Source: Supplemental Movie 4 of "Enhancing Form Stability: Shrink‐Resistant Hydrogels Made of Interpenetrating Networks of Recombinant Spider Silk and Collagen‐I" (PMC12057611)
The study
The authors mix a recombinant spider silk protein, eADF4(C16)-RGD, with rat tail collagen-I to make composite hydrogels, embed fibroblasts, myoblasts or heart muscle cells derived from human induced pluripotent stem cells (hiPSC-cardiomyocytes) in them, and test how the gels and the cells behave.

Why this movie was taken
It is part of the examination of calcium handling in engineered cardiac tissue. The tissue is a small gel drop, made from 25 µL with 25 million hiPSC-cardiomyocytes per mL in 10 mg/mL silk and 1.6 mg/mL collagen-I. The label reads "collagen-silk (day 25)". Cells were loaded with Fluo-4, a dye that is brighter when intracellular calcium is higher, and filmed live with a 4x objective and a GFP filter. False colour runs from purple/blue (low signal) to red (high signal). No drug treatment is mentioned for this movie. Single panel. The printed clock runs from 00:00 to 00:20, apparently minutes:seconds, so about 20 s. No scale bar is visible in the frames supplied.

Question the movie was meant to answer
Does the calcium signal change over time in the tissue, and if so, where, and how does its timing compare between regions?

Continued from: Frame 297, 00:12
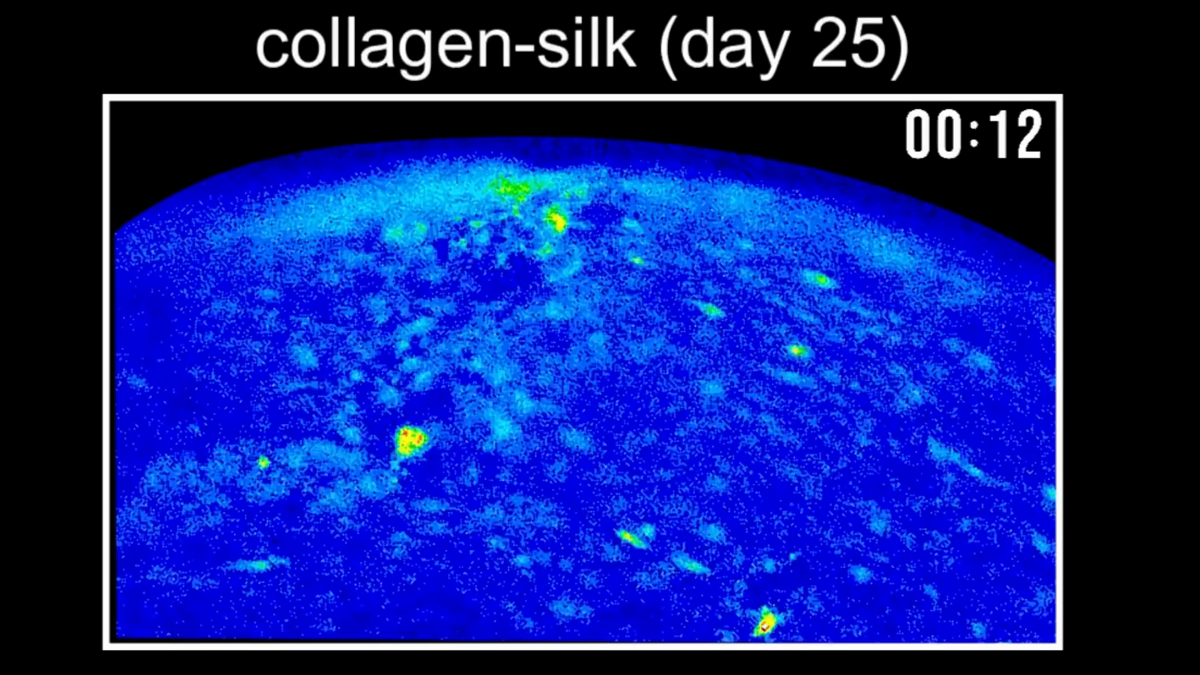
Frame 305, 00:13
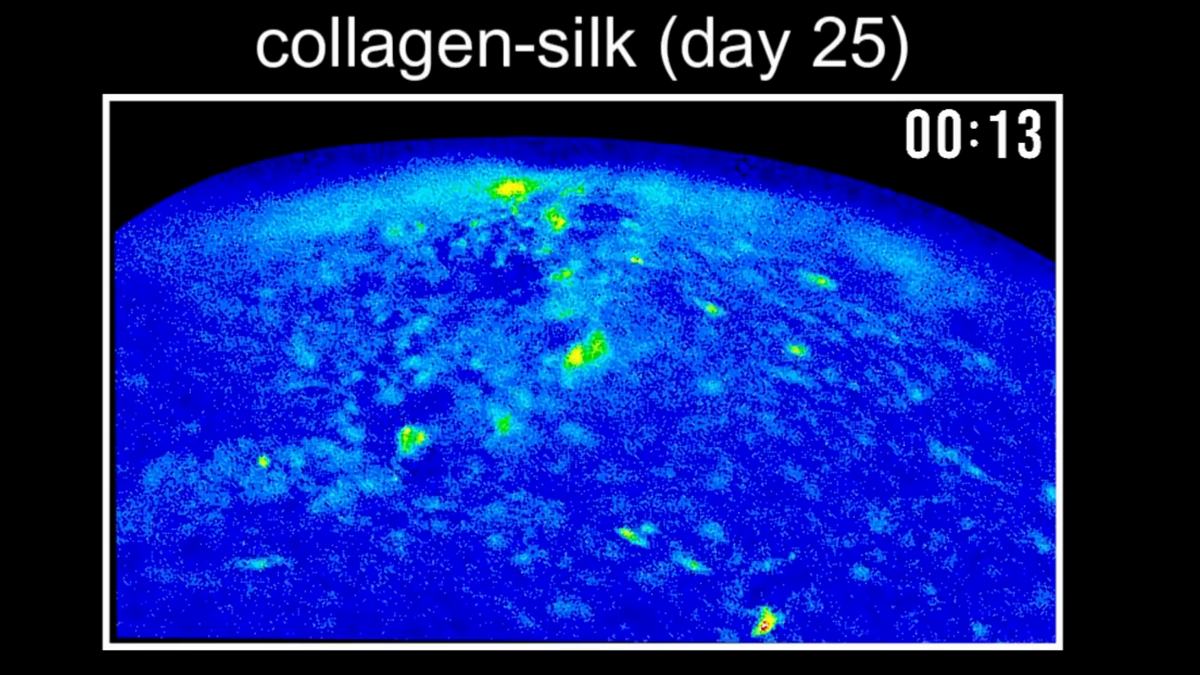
The central pair of cardiomyocytes fires a fourth time, three and a half seconds after its last transient, so its slow rhythm holds. The cluster at the margin is already at its peak while the pair has risen only slightly, and the end of the marginal band beside the aligned flank also leads. The pair then jumps to a high level, its whole upstroke taking about a third of a second, and cells between it and the margin brighten with it. The focus on its deeper side rises at nearly the same time. The margin has now led four beats in a row by 0.1 to 0.2 seconds, so excitation most likely enters this group at the margin.

Faint tissue around the flank's cells on the side nearest the pair also strengthens. The flank's bright elongated cells do not stand out any further from that background, so part of the flank may share the beat while its brightest cells do not, though out-of-focus light from the centre could contribute. The deep cluster keeps clearing calcium, still independent of this beat.

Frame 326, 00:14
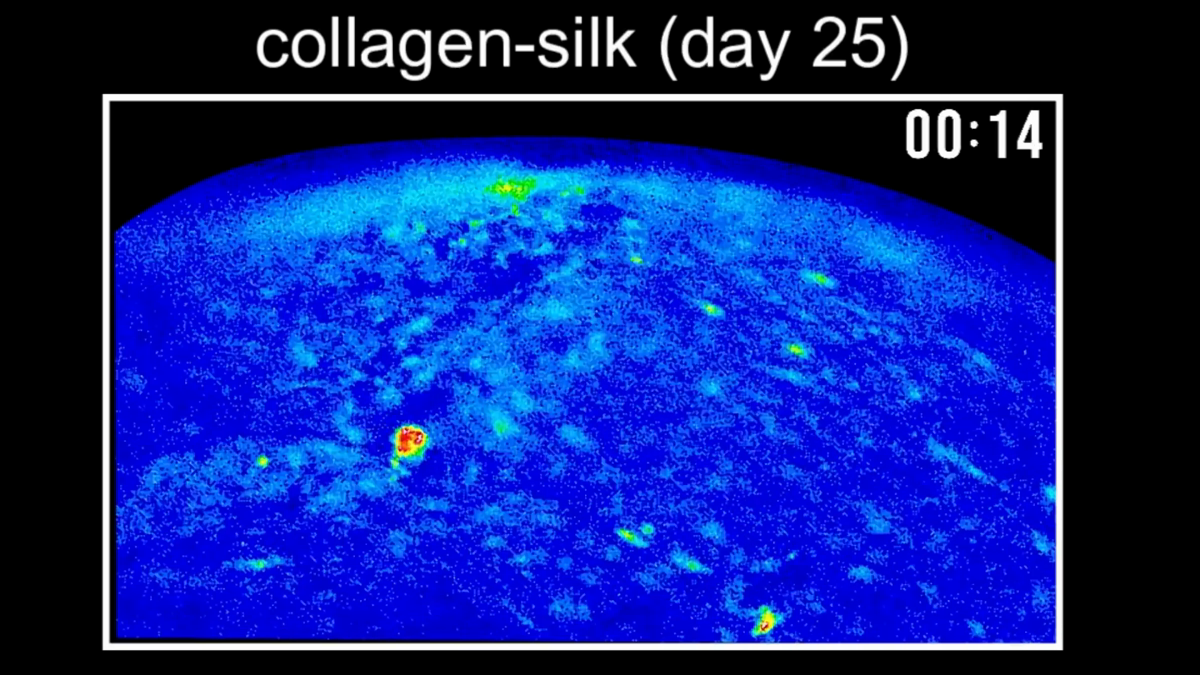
The deep cluster of cardiomyocytes fires again while the central pair clears its calcium. The cluster's Fluo-4 signal sinks most of the way to background, leaps to a very high level within about a fifth of a second, and stays there. Such a fast return fits ryanodine-receptor release from stores that SERCA has already refilled enough for another beat.

The pair climbs slightly further, then falls nearly to background in about half a second. Cells toward the margin fade with it, while the deeper-side focus recovers about a tenth of a second later. The marginal band beside the flank fades more slowly still, over the better part of a second, and the faint flank tissue nearest the pair fades too, so these parts rise and fall with the beat. As the pair passes its peak, the deeper tissue again moves toward the margin and back, so the twitch follows each of these beats.

The cluster also discharged during the pair's previous recovery. Weak coupling could produce this, but at 00:06 the pair fired while the cluster was still high, and the cluster's intervals vary from 1.6 to three seconds while the pair's hold near three and a half. Independent pacemakers fit better.

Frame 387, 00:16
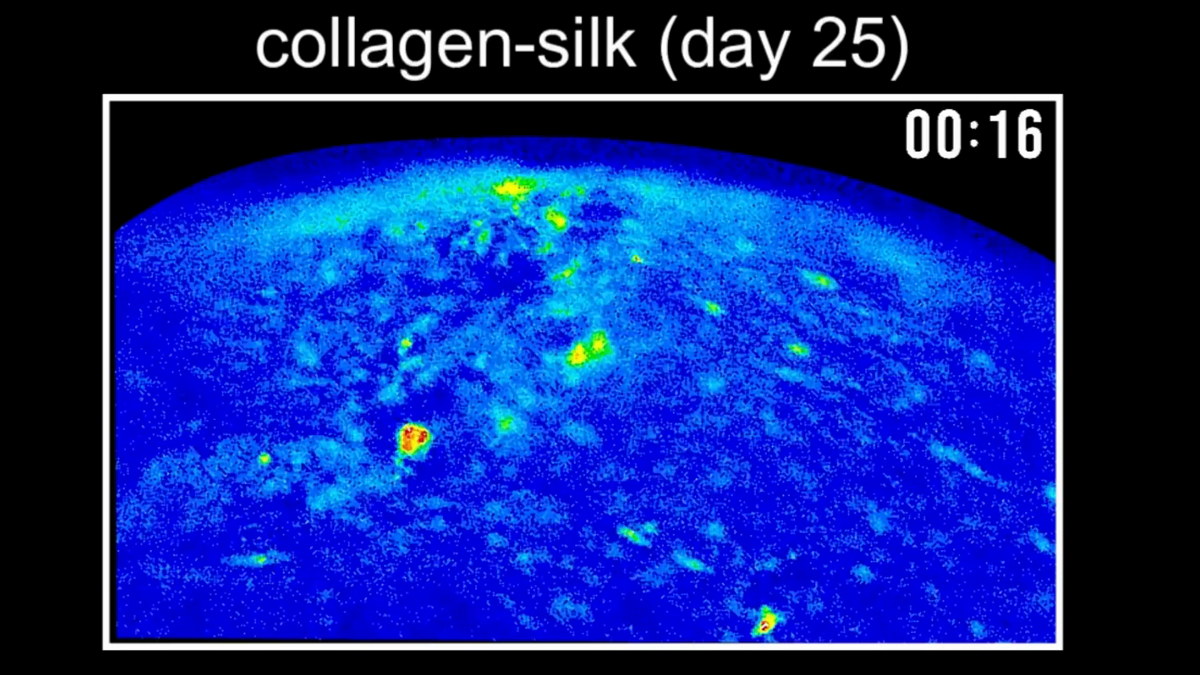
The central pair of cardiomyocytes fires a fifth time, just over three seconds after its last transient, the shortest gap so far. The cluster at the margin leads again, by about 0.2 seconds, but now the tissue at the flank opposite the aligned one rises with it, ahead of the centre; in earlier beats it rose about when the pair did. The marginal band beside the aligned flank, cells toward the margin and the deeper-side focus join as the pair rises. The route into the group has therefore shifted, perhaps because another pacemaker on that side fired first and also made this beat early. Foci around the deep cluster then begin moving toward the margin, as after earlier beats, while those on the aligned flank hardly move.

Before this, the deep cluster clears most of its calcium, the chain-side group inside the margin flares, and the thin chain fires. The cluster refires less than 0.2 seconds after the chain, but at 00:06 the chain fired while the cluster was high, so separate pacemakers still fit better. The chain's cell nearest the margin again recovers last. The flank-side group fires almost together with the pair, on its own four-second rhythm. The flank's bright cells show no clear transient.

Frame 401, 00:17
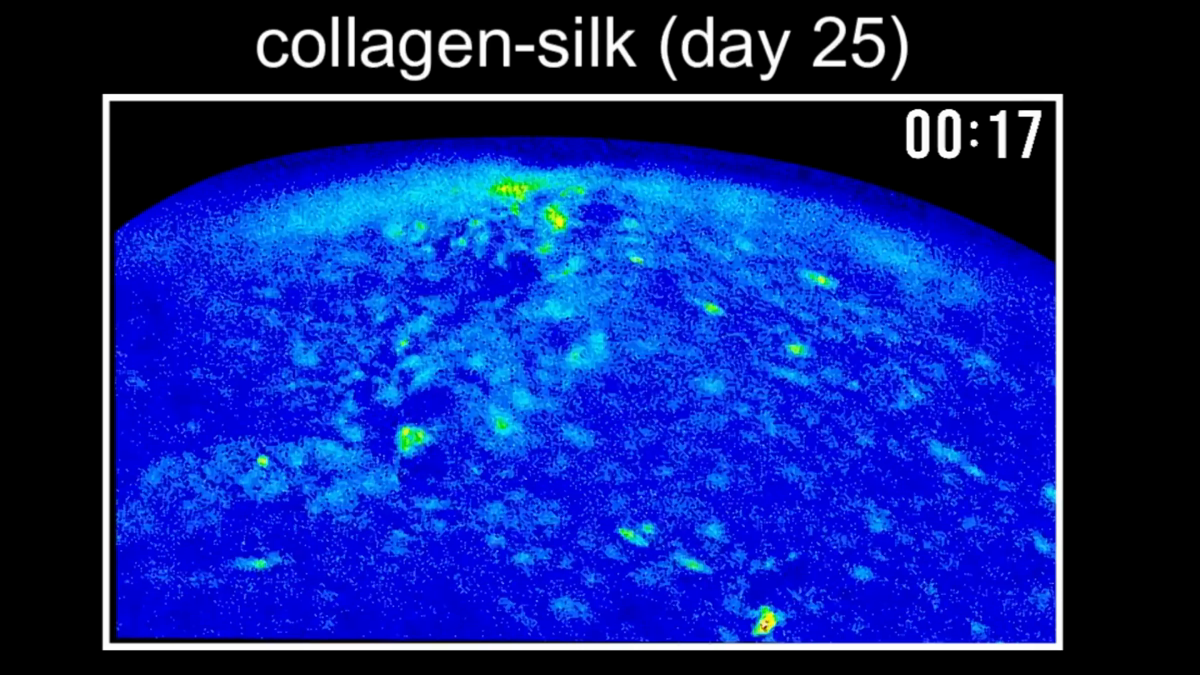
The deep cluster and the central pair are both clearing calcium, but on separate schedules. The cluster's Fluo-4 signal begins dropping sharply while the pair is still at its peak. The pair then falls nearly to background within about half a second, while the cluster keeps some signal above its surroundings. Cells between the pair and the margin fade with the pair, and the deeper-side focus fades slightly more slowly, a difference in recovery that has now repeated over several beats. The pair's own two cells fall almost together.

The cluster at the margin, which led this beat, gives back more than half of its rise but keeps a slow tail. The chain-side group just inside the margin also finishes clearing, while the flank-side group remains high.

Foci around the deep cluster reach their furthest point toward the margin and then slide back as the pair's calcium falls, which fits contraction followed by relaxation better than drift. Movement follows this shared beat, although the deep cluster's own discharge just beforehand moved nothing measurable. The marginal band beside the flank and the faint tissue nearest the pair fade after the pair, while the flank's bright cells stay largely unchanged.

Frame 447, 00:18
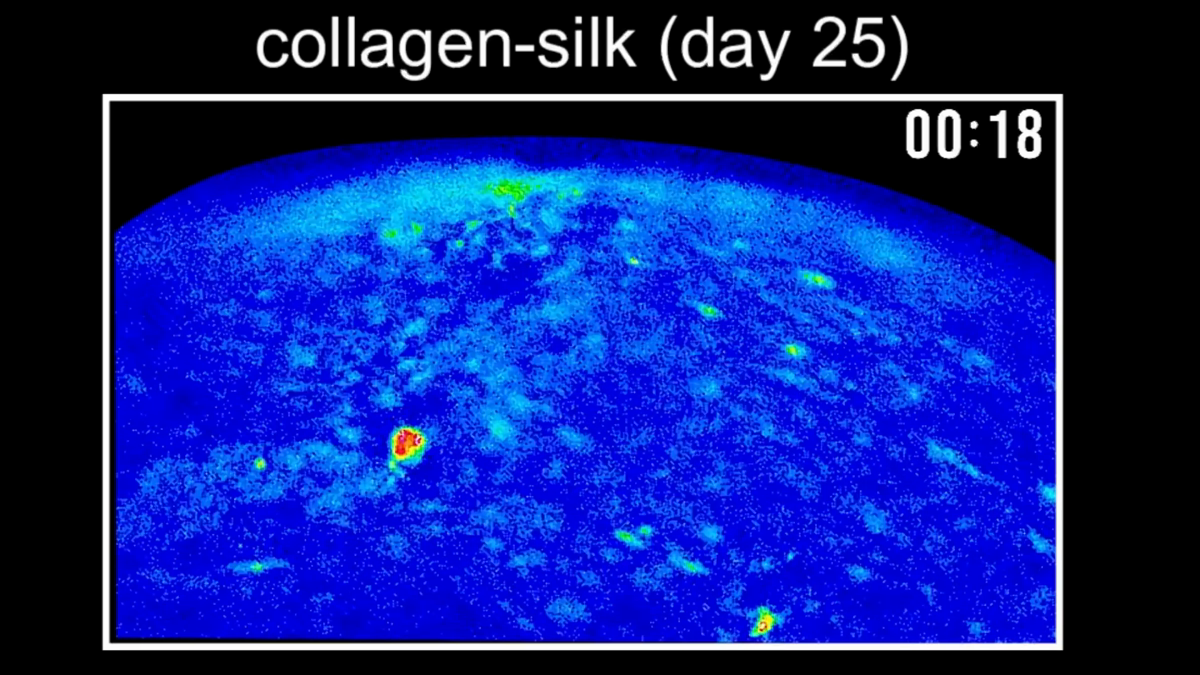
The deep cluster of cardiomyocytes finishes clearing its calcium, rests and fires again. Its Fluo-4 signal falls further than before the 00:14 beat, stays low for more than half a second, edges up slightly, then leaps to a very high level within about a fifth of a second. This follows its last discharge by nearly three seconds, as long as its longest earlier gaps, so its pacing is irregular. The small early rise could be slow depolarisation toward threshold or simply the foot of the release.

The central pair stays silent and its deeper-side focus finishes clearing, so this beat is not shared with them. The flank-side group holds its signal for about a second, then clears; a few foci just inside the margin on the opposite side brighten modestly near the end, on a rhythm of their own.

At the very end all foci, including those on the flank, step sideways by a similar amount between two successive images. That is too uniform and abrupt to be the cluster's contraction, and probably shows the whole drop or stage moving. The flank's bright cells still show no transient.

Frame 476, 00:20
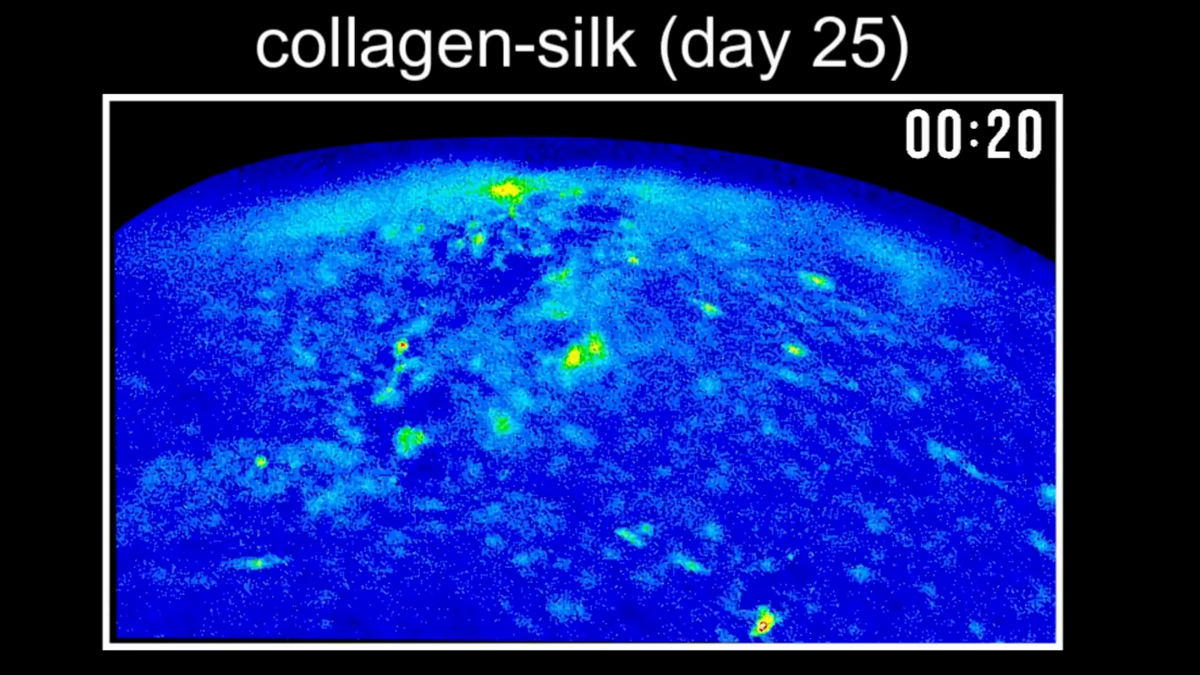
The central pair of cardiomyocytes fires a sixth time, three and a half seconds after its fifth, and again within its wider group. The cluster at the margin leads by about 0.14 seconds, with the marginal band beside the aligned flank and the tissue at the opposite flank close behind and also ahead of the pair. The pair's Fluo-4 then jumps within about a third of a second while cells toward the margin and the deeper-side focus brighten. The cluster has now led all six beats, so gap-junction spread from the margin toward the centre remains the best explanation, although images 0.14 seconds apart cannot trace the path.

The thin chain flares over half a second earlier, then dims except in its cell nearest the margin, which again recovers last. Across the film the chain's lead over the pair's next beat has ranged from about 0.1 to more than two seconds, and no flare preceded the 00:09 beat, so it is unlikely to trigger the pair.

The deep cluster begins clearing as the chain fires and is well down before the pair rises. Local rhythms are still only partly coordinated, and the aligned flank's bright cells show no clear transient.

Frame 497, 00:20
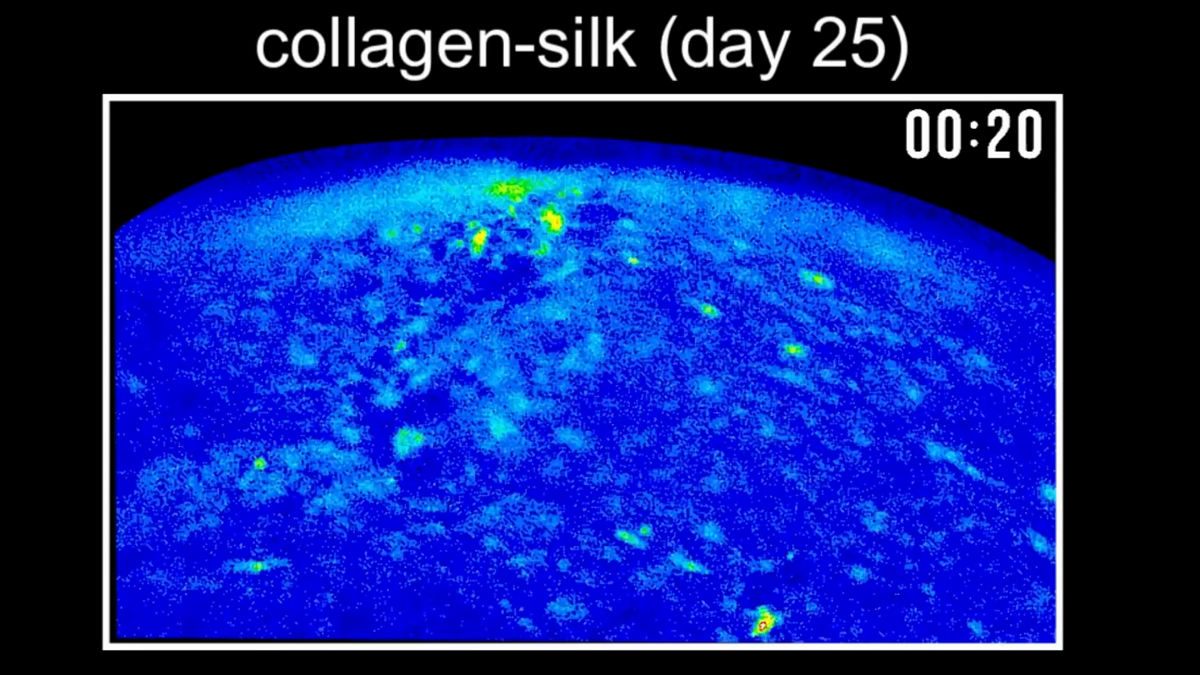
The central group of cardiomyocytes clears its calcium while sites just inside the margin discharge, so the film ends with the tissue still in mixed phases. The pair holds its Fluo-4 peak briefly, then drops nearly to background within about half a second, its two cells falling almost together. Cells toward the margin fade with it, and the deeper-side focus again lags slightly, consistent with cell-to-cell differences in action potential duration or SERCA uptake. As the calcium falls, the deeper tissue once more completes its pull toward the margin and relaxes, as after every earlier beat of this group.

The chain-side group inside the margin flares during the pair's peak, and the flank-side group starts a third of a second later. This lag has shrunk steadily, from nearly three seconds at 00:05–00:08 to two, then just over one, and now a third. That is what two independent pacemakers with periods of about five and four seconds would do, and it argues against coupling between them. The chain's last cell is clearing, and the aligned flank's bright cells remain steady.

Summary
HiPSC-cardiomyocytes in this drop cycle calcium spontaneously, as one wide coupled group plus several small groups with their own rhythms. In cardiomyocytes generally, an action potential admits calcium, ryanodine receptors amplify it, and SERCA and the sodium-calcium exchanger clear it (PMC6078349). The Fluo-4 transients here fit that cycle, usually rising within about half a second or less and falling more slowly.

The wide group beats near 00:02, 00:05–00:06, 00:09, 00:13, 00:16 and 00:19–00:20, every 3.2 to 3.6 seconds. It includes the cluster at the margin, parts of the marginal band, tissue at the opposite flank, the central pair and its neighbours. The cluster at the margin leads the pair by 0.1 to 0.2 seconds in all six beats, so excitation probably spreads inward through gap junctions. Each beat is followed by a brief pull of the deeper tissue toward the margin. The deep cluster fires irregularly, every 1.6 to three seconds; the thin chain every four to five; two groups just inside the margin about every four and every five. Other bright foci and the aligned flank's brightest cells show no clear transients.

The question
Yes, the calcium signal changes over time, and the movie shows this clearly. Timing is shared, within about 0.2 seconds, across the wide group, but differs between that group, the deep cluster, the thin chain and the two groups inside the margin. At 00:06 the pair, chain and deep cluster are all high; at 00:10 the cluster is high while the pair is low; at 00:16 pair and cluster are high again; at 00:20 both are low while sites inside the margin are high.

Why the timing differs is answered only partly. Separate pacemakers fit best, because the lag between the two inner groups shrinks steadily from nearly three seconds to a third of a second, as expected from unequal periods. Weak or intermittent conduction elsewhere remains possible. Images 0.14 seconds apart cannot trace a wave's path, and out-of-focus light blurs each group's extent.

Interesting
First, the margin leads the centre in every beat, but the opposite flank, which rose about when the pair did in the first four beats, preceded it at 00:16 and 00:20. Either a pacemaker sits near the margin, or different edge sites take turns. I am fairly sure of the margin's lead, less sure of the change of route. Faster voltage imaging would map the path; local pacing and a gap-junction blocker such as carbenoxolone would test coupling, and connexin-43 staining would show possible contacts.

Second, the deeper tissue moves by about half a percent of the field's width, furthest about 0.4 seconds after the pair's calcium rise, and returns within about a second. It does so after every beat of the wide group and not measurably after discharges of the deep cluster or the inner groups. Contraction follows the calcium rise in other hiPSC-cardiomyocytes too (PMC5754453), so I am fairly confident that this is contraction. Separate lasting steps near 00:08 and 00:18, and one mixed with the first beat, look like the drop or stage moving. Embedded beads with and without a myosin inhibitor, with calcium imaging running, would test this.

Third, transients differ in length: about half a second at half height in the pair, about one second in the deep cluster and inner groups, and in the chain from 0.7 seconds up to about 1.1 in the cell nearest the margin. Different action potential durations or SERCA uptake could explain this, though the false-colour scale makes the durations approximate. Simultaneous voltage and calcium imaging, with caffeine-induced store release, would separate them.

